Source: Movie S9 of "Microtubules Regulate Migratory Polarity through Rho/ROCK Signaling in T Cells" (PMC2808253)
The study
The authors use drugs to disrupt microtubules and to block ROCK kinases (targets of the small GTPase RhoA) in T cells, and examine cell shape, polarity and migration. A migrating T cell normally has a lamellipodium at its front and a uropod at its rear.

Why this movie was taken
It tests adding a ROCK inhibitor to cells already lacking normal microtubules. CCRF-CEM cells (human T lymphoblastic leukaemia line) were pre-treated with 20 µM nocodazole, which depolymerises microtubules, for 10 min, plated on a dish coated with the integrin ligand ICAM-1 and stimulated with 1 nM of the chemokine CXCL12. The ROCK inhibitor Y-27632 (10 µM) was added during filming, at 12 min. Single panel of transmitted light, apparently phase contrast, greyscale; no fluorescent marker. One frame every 15 s, 102 frames; the printed clock runs from 0 to 25 min. Labels read "Nocodazole" at the start and "+ Y-27632" at the end. No scale bar is visible in the frames supplied.

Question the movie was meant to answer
Do the shape, surface activity and movement of nocodazole-treated T cells change after Y-27632 is added, and if so, how and when?

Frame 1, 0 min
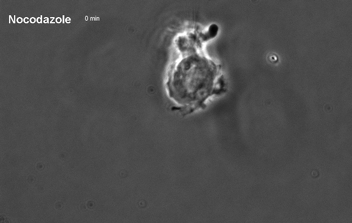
This T cell is in a contracted, poorly polarised state, as expected if losing its microtubules has driven up actomyosin tension. Normally, CXCL12 receptor signalling and LFA-1 binding to ICAM-1 let a T cell push out a flat, actin-rich lamellipodium, while RhoA, ROCK and myosin II squeeze and retract the uropod behind it. In other cells, depolymerising microtubules frees the Rho activator GEF-H1, so RhoA and ROCK raise myosin activity throughout the cortex. Y-27632, due at 12 min, asks whether that ROCK activity is what holds this cell in its present form.

Before the inhibitor, the cell body is compact and rounded, and a waist separates it from a lobed extension ending in a dense knob. The bright halo suggests the cell is thick and stands tall rather than lying spread on ICAM-1. Short, ragged projections edge the opposite side, but no broad, thin lamellipodium is visible. The lobes could be blebs, where cortical pressure pushes membrane outward, or the narrowed end could be a distorted uropod; a single frame cannot separate these, nor show whether the cell is migrating. Bleb-like turnover and net displacement over the next minutes will be the baseline against which the drug is judged.

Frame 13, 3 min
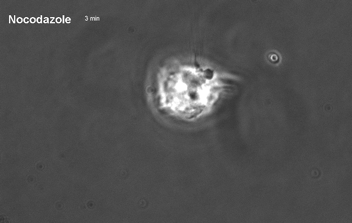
The cell first pulls its rear forward, then loses its hold on ICAM-1 and gathers into a tall, rounded mass, so contraction seems to be beating adhesion. For about a minute and a half the knobbed end and the body move the same way, the knob slightly faster, leaving thin tethers anchored behind. The opposite, finely fringed edge advances by about a knob's width. That favours a uropod-like rear over simple blebs, and shows that some front-rear coordination survives.

The advance then stops. From about 1 min, a lobed, ruffling protrusion has begun to burst from the side of the waist. It lies out of focus, so it is probably above the dish rather than gripping it. As it swells by 2 min, the attached body narrows, as if cytoplasm were being squeezed into it. By 3 min the cell is compact and very bright, with new blurred projections on the opposite side and the tethers still attached.

Such rapid switching of protrusion site fits high cortical tension with unstable polarity, probably ROCK-driven, though ROCK has not yet been tested here. Weak integrin adhesion could also contribute.

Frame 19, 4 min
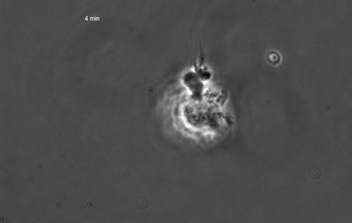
The cell stays anchored by its rear while the body above keeps deforming, so strong cortical activity is producing shape change rather than crawling. The dense knob and its tethers hardly move, whereas the body shifts away from them and a narrow-necked lobe emerges between the two. The rounding at 3 min was therefore a passing phase, not a settled collapse.

The neck shows at about 4 min, is obscured 15 s later, then reappears, as if a band of cortex were repeatedly tightening and pushing cytoplasm into the body. Actomyosin, probably driven by ROCK, could do this, though a swaying body could also hide and reveal the neck. Ridges and pointed folds on both flanks are replaced between successive frames, so actin-driven protrusion evidently continues but no site becomes a lasting front. Much of the body remains blurred and ringed, consistent with it standing off the ICAM-1 and gaining little traction.

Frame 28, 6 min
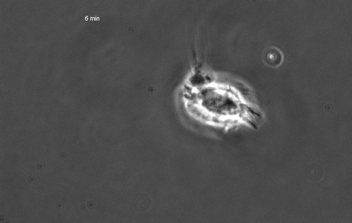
The cell now favours one flank for spikes but still cannot turn it into a stable leading edge, while rounded bulges come and go elsewhere. The rear knob stays tethered as narrow, pointed projections form again and again on the side of the body pointing away from it at an angle. They change angle and number within 15–30 s, and two remain at the end. Protrusion is unstable, but its location is not wholly random.

CXCL12 signalling probably still drives actin assembly there through Rac or Cdc42, with high cortical tension preventing a broad lamellipodium. The spikes could be filopodia-like actin bundles or ruffles seen edge-on.

Just before 6 min a smooth, pale bulge swells on the opposite flank. Granular cytoplasm fills that side within 15 s, and the bulge is gone 15 s later. Another bulge beside the spikes, at about 6.5 min, is equally brief. Smooth outlines, rapid filling and rapid loss suit blebs, which pressure from a contracting cortex inflates (PMC3989058), although 15 s sampling cannot follow a whole bleb cycle.

The necked lobe reappears around 5–6 min before the body compacts into an oval close to the knob, consistent with repeated cortical squeezing, though tilting remains possible. With its rear still held, the cell shifts its mass but does not migrate.

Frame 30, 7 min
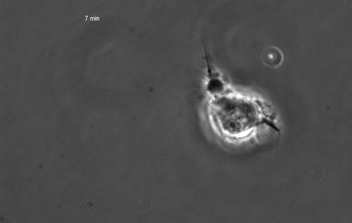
The cell's rear is now moving with its body instead of staying put. Within about 30 s the dense knob and the cell body shift together, by roughly the knob's own width, toward the flank carrying the pointed projections, while debris on the dish stays still. This qualifies my earlier view that the rear holds the cell in place: the attachment can slip, lengthen or partly release. One tether now trails from the knob as a straight, slanted strand, as a retraction fibre under tension would. Contraction probably pulls the rear along, but a loosely attached cell swinging on its tether could look similar.

The body also changes from a narrow oval to a broader, rounder mass with its granular interior in view, so it has relaxed, tilted or settled lower. A ragged protrusion erupts from its underside flank and is gone 15 s later, whereas the spikes persist and end as one thick, dark projection. Protrusion therefore keeps its bias, still without a broad lamellipodium.

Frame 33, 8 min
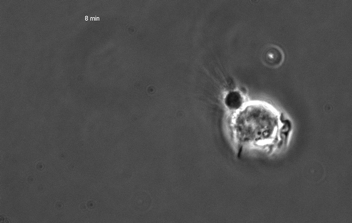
The cell now translocates along a front-rear axis: the uropod-like knob and body advance together over 45 s, the knob by more than its own width, towards the protruding flank. A fan of fine fibres trails behind the knob, replacing the single prominent tether. The rear is probably being pulled by actomyosin against adhesions on ICAM-1, but the fibres could be stretching elastically as well as peeling off, and the frames so far cannot say which.

At the front, the thick spike breaks into several prongs, which give way to a folded, then curled ruffle. The earlier spikes may therefore have been partly ruffles seen edge-on. Rac-driven actin assembly could explain this persistent bias, yet no broad, flat lamellipodium forms, and a separate spike appears on another flank. The body stretches along the direction of travel, then rounds beside the knob by 8 min, consistent with a protrusion-contraction cycle. The pre-drug baseline thus includes real movement, but with an unstable front.

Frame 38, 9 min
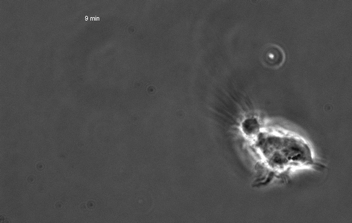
The cell completes a protrusion-contraction step: it extends a thin front, then body and uropod-like knob move up behind it. The body first contracts into a tight, round mass while the knob barely moves. It then elongates away from the knob and pushes out a thin, veil-like sheet with internal folds. The knob's fastest advance follows, bringing its total to nearly two knob widths, with the fan of retraction fibres still behind. This order suggests that the sheet gained some traction before myosin pulled the rear free, though the body swinging over it could look similar.

The sheet qualifies my view that no flat protrusion forms: the cell can make a lamellipodium-like one, probably through Rac and Arp2/3, but cannot keep it. Within about 30 s it rounds into a fold, then crumples into dark ridges on the flank as the body passes it and spikes extend from the leading tip. At its rounded stage it could also be a bleb, but its folds favour a ruffle. Polarity is thus steadier at the rear than at the front.

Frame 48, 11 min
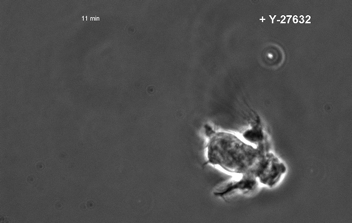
The cell abandons its advance and reverses, with a cortical constriction splitting its body in two. At first the body lengthens away from the knob and the waist forms, while spikes appear at the opposite end, giving competing protrusive ends. By about 10.5 min the knob has been carried forward more than twice its width. It then recoils almost to its 9 min position, drawn out toward its remaining fibres, and the whole body goes back by more than its own width in little over a minute. Much of the knob's advance was therefore probably reversible stretching of tethers that had never let go.

The waist is tightest at about 11 min, then the leading lobe shrinks as the opposite lobe enlarges, as if cytoplasm were being squeezed through a contractile ring, probably of ROCK-driven actomyosin. Tilting could exaggerate this. A thick, branching projection grows from the waist.

The Y-27632 label appears only for the last three frames, after the recoil has begun and the deep waist is established, and slightly before the stated addition at 12 min. The reversal and its new heading are therefore not drug effects, and the lobe's later enlargement may simply continue them.

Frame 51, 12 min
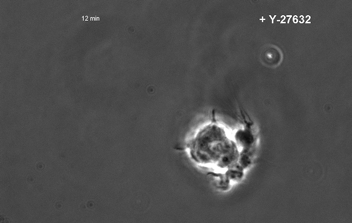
The cell empties its former leading lobe and gathers its cytoplasm into one rounded body, completing the reversal begun before the label appeared and still moving in the reversed direction. Within about 15 s the lobe shrinks to a small dark nub while the opposite lobe lengthens, which supports squeezing through the waist over mere tilting. The nub then collapses into a beaded, crumpled strip along the body's flank, still joined to the knob. Faint fibres briefly extend from its outer side, probably retraction fibres from a lobe that had touched the dish.

At the opposite pole, a blurred veil swells between two spikes and is gone about 15 s later, leaving the spikes. It could be a ruffle or a bleb, but either way it fails to become a front. The branching projection also shortens and folds.

The label slightly precedes the stated addition at 12 min, so the cell has probably met the drug for only about half a minute. No relaxation or spreading is visible. Continued rounding suggests that contractility persists, probably because Y-27632 has yet to enter the cell and let myosin phosphorylation decline.

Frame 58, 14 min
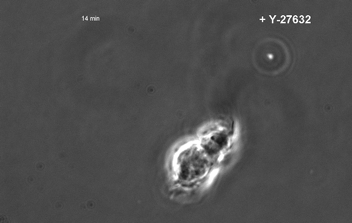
The cell switches from rounding to elongating and loses its dense rear knob, perhaps the first sign that Y-27632 is lowering cortical tension. Until about 13 min it remains round, with the knob and crumpled strip along its flank and brief, blurred projections below it. Over the next half minute the knob blurs and disappears as a separate dark mass while the body stretches into a spindle. A smoother flank bordered by a thin veil replaces the strip. The knob had marked the rear through almost all the pre-drug record, so its material has probably merged into the rear lobe, although refocusing could hide part of it.

Another faint veil fans out around the end facing away from the rear fibres. It first appears before the focus shifts, so refocusing alone does not explain it. With less ROCK-driven myosin activity, Rac-dependent actin assembly could push membrane outward more easily. The tapered rear is drawn toward the body, while the body continues in the direction it took before the drug.

Yet the leading veil crumples into folds and a waist returns by 14 min, so contraction is probably not abolished. Because similar extensions occurred before the drug, sustained spreading is needed to establish its effect.

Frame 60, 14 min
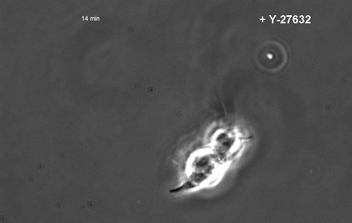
The cell stays elongated and waisted without forming a stable front, so any fall in ROCK-driven tension is still partial. Pale borders surround both lobes, and fine, faint projections reach out along one flank. These projections are probably thin membrane, but much of the smooth border could be phase halo around a thick cell as the focus changes. A comparable pale border lay along one flank at 8–9 min, before the drug, so it is not evidence for Y-27632.

The folded veil at the end away from the rear fibres does not become a broad front: its folds draw together into two dark strands, then a single thick spike. This could be bundled actin or a ruffle now seen edge-on. A slender spike on the rear lobe also swings from lying along the flank to pointing outward.

The rear lobe briefly reaches toward its old anchorage, then draws back, leaving straight fibres behind it, so some pulling force probably persists. The granular interior of the larger lobe looks narrower, but a focus change makes that uncertain. The cell has not yet clearly migrated.

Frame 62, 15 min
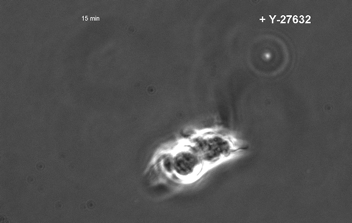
The cell replaces its single thick spike with a broad, folded protrusion and shifts its body toward it, so actin assembly at this end recovers, at least briefly. The spike first persists, thickening into a ridge at its base. About 15 s later a veil fans out beyond the front lobe, with folds inside it; the spike was probably a gathered ruffle. The veil is blurred, so it may stand above the dish rather than grip ICAM-1.

Both lobes shift toward this sheet and the cell swings round, while the rear fibres stay near their old place. This is modest net movement, though turning on a tether could account for part of it. The waist is shallower in outline but still separates the granular lobes. The sharper granules partly reflect refocusing, so they do not by themselves show flattening.

Falling ROCK activity, probably lowering myosin tension, would let Rac-driven protrusion widen. A similar sheet near 9 min crumpled within about 30 s, so this one's persistence is the test.

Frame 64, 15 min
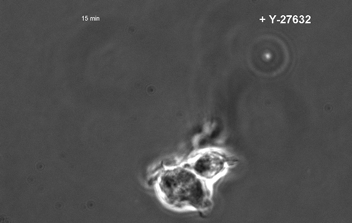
The cell shifts most of its cytoplasm into its leading lobe and moves away from its old anchorage, but without keeping the broad sheet. That sheet shrinks to a blurred remnant within about 15 s, then only crumpled ridges remain along the flank as the enlarged lobe pushes out beside them. It thus lasts no longer than the sheet seen before the drug, so protrusion is not yet more stable under Y-27632.

The front lobe swells as the rear lobe shrinks and the waist sharpens between them, which suggests cytoplasm flowing through a constriction that still has some actomyosin tension. A softer cortex at the front, perhaps from partial ROCK inhibition, could also let this lobe expand; refocusing may exaggerate its size.

Both lobes advance together, and beaded, out-of-focus material trails toward the old rear fibres. This could be a stretched, poorly retracted tail, as expected when ROCK is blocked, or membrane folds on slackening tethers. A small pointed projection now marks the new leading side.

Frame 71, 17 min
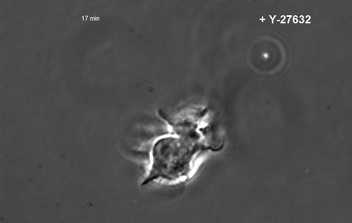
The cell's waist loosens and thin membrane spreads from several sides at once, the strongest evidence so far that cortical tension is falling under Y-27632. Until about 16 min a bright boundary still divides the lobes. Within about 15 s the rear lobe loses its tight halo, flattens, and its granular cytoplasm becomes continuous with the larger lobe. Only notches remain by 17 min, so the constriction has eased, at least for now, although refocusing contributes to the sharper detail.

Veils fan out from both flanks and the rear, including one stretched between two spikes, and are repeatedly replaced rather than consolidated. Rac-driven actin assembly probably meets less myosin resistance here, but without microtubules or a dominant front it has no single direction. The body accordingly stalls and swings round toward the side of its old fibres, undoing most of its last advance without returning to them, while the beaded tail gives way to rear veils. Thick spikes persist, so spreading is broader but not yet migratory.

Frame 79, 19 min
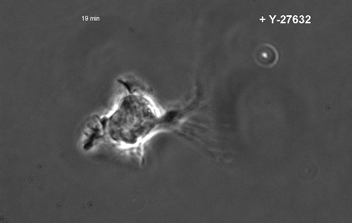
The cell resolves its competing protrusions into one front-rear axis and translocates. The waist returns soon after 17 min and the rear lobe stretches out; around 18 min this lobe shrinks back toward the body, leaving a fan of retraction fibres. The two lobes then merge into one rounded, granular body with a tapered, uropod-like tail. Throughout, the body moves almost straight away from the fibres, by about its own width in two minutes. Its speed is close to that of the pre-drug advance, so what might be new is persistence, not pace.

The flank veil present at 17 min crumples and refolds but keeps its site, ending as a ruffled, narrow-based protrusion opposite the tail. Lasting about two minutes, it outlives the pre-drug sheet that crumpled within 30 s, consistent with Rac-driven actin assembly facing less cortical tension under Y-27632. It is still no broad lamellipodium, and spikes remain on both other flanks.

Rear withdrawal implies residual contractility, or pull from the front. A similar axis at 8 min reversed, so its persistence is the next test.

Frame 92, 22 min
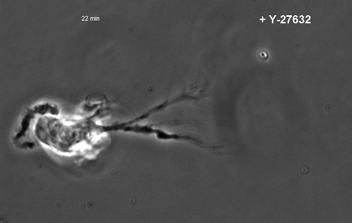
The cell holds its front-rear axis and migrates, passing the persistence test, but it leaves its rear behind. Over about three minutes the body moves steadily away from the fibre ends by more than its own width. The fibre ends hardly shift, so the uropod-like tail is drawn out into two long, thick, beaded branches, with a thinner one between them that fades. This makes front traction a likelier driver than residual rear contraction, and simple swinging on a tether less likely.

Failed tail release fits ROCK inhibition, where myosin cannot pull the rear off its adhesions; cells given Y-27632 in companion movies of this study also trail long tails. It is not specific to ROCK: T cells on ICAM-1 also elongate and lose the uropod when calpain-dependent LFA-1 turnover is blocked (PMC2994845).

At about 20 min a thin, flat sheet spreads from the leading end and the granular body elongates behind it. Renewed rather than static, it lasts over a minute, where the pre-drug sheet crumpled within 30 s, and is the most lamellipodium-like front so far. By 21 min its edge folds into dark ridges, which rebuild as a crescent capping the front by 22 min. Rac-driven actin assembly is therefore probably renewed at one site. Side protrusions fall back toward the rear as ruffles. The tail remains anchored, so recoil is still possible.

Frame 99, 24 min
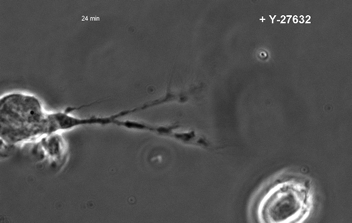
The cell keeps migrating away from its anchored rear, now with a broader, flatter body. The crescent at the front first crumples into lumps. Within about 15–30 s granular cytoplasm moves up behind it and the two merge, so this protrusion is occupied rather than abandoned. The body then stays wide and finely detailed for about a minute while stationary debris remains in similar focus, which favours real spreading. Rac-driven actin assembly against a softened, ROCK-inhibited cortex probably explains this, though the leading edge has now left the field.

The tail lengthens instead of recoiling. Its ends stay put, and the lower branch thins into separate beads as a strained, poorly supported membrane tube would, so rear release remains defective. One flank ruffle shrinks to a trailing spike. The opposite one keeps refolding near the rear, so stray protrusion persists.

A second, rounded cell arrives with moving debris, so it is probably drifting and says little about the drug.

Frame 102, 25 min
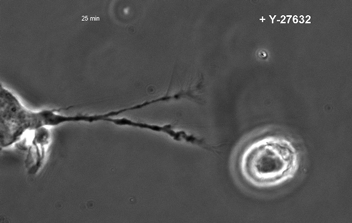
The cell ends the movie still migrating with an unretracted rear: its body moves farther out of the field while the two tail branches stay anchored. The tail's fork and the lower branch's beads shift slightly toward the body as splayed fibres hold the tips, so traction from the body appears to be stretching the tail and perhaps starting to peel it. The lower branch fills in again between its beads, so its thinning was brief and the tail stays one continuous process.

Near the rear, the remaining flank ruffle refolds into a long, pleated flap, showing that actin-driven protrusion persists outside the front. The second cell stays rounded and ruffled on one side, travelling in roughly the same direction as loose debris but more slowly, so drift remains likely.

Overall, added Y-27632 is followed, after several minutes of unstable shape changes, by sustained translocation and defective tail retraction. Reduced ROCK-driven myosin tension probably explains the tail and may help one front persist. The heading itself resembles that of the reversal begun before the drug, however, and one cell without a matched vehicle control cannot prove the cause.

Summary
T cell migration needs actin-driven protrusion and integrin traction at the front, balanced by RhoA/ROCK-driven myosin contraction that retracts the rear. Microtubule loss raises RhoA activity in other cells through GEF-H1 release (PMC7399486).

Before inhibitor, this nocodazole-treated cell stayed compact and tethered by a dense, uropod-like knob, repeatedly forming waists, spikes, brief bleb-like bulges and short-lived ruffles. It was not immobile: from about 6 to 10.5 min it advanced more than two body widths, then knob and body recoiled. This reversal began before the drug label appeared.

After Y-27632, the cell stayed rounded until about 13 min, then elongated and lost its dense knob. From 14 to 17 min its protrusions competed, its waist came and went, and it made little net progress. From about 17 min it moved steadily one way until the end, with a thin front sheet around 20–21 min. Its rear remained anchored and stretched into a long, forked tail. Reduced myosin tension probably underlies the tail and may help the front persist.

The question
Partly answered. Shape changes most clearly: the compact, knobbed cell becomes elongated, with an unretracted tail. Surface activity shifts from spikes, brief bulges and ruffles towards veils, from several sides by 17 min, and a front sheet lasting over a minute, but spikes, folding and flank ruffles persist. Movement becomes more persistent, not faster: about half a body width per minute both in the pre-drug advance and after 17 min. The final heading resembles that of the pre-drug reversal, so the drug need not have set it. Companion movies support a drug effect on the tail: cells given Y-27632, with or without nocodazole, trail long tails, whereas in nocodazole alone most cells stay round or spread briefly and one thin tail shortened again within about two minutes. The same treatment in another cell also left blebs for several minutes. The causal link remains limited by one cell without a matched vehicle control, varying focus, and a front that leaves the field.

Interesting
First, the tail forks into thick, beaded branches held by splayed fibres. ROCK inhibition may prevent adhesion release, but T cells also elongate when calpain-dependent LFA-1 turnover is blocked (PMC2994845), and nocodazole itself slows adhesion turnover in other cells (PMC4272306). I am confident of the failed retraction, less so of the cause. Imaging LFA-1, actin and phospho-myosin, then washing out Y-27632, would test it.

Second, a waist recurs before and for several minutes after inhibitor, sometimes as one lobe shrinks and the other grows. It could be a contractile ring, but tilting can mimic one; confidence is moderate. Volumetric imaging of myosin II, with blebbistatin, could distinguish them.

Third, the cell settles on one lasting direction after several minutes of competing protrusions, apparently despite disrupted microtubules. Lower tension may let one Rac-driven front win, the anchored tail may bias direction, or the pre-drug reversal may simply have resumed; confidence is low. Rac biosensors, microtubule imaging, laser cutting of the tail and many vehicle-controlled tracks would test this.

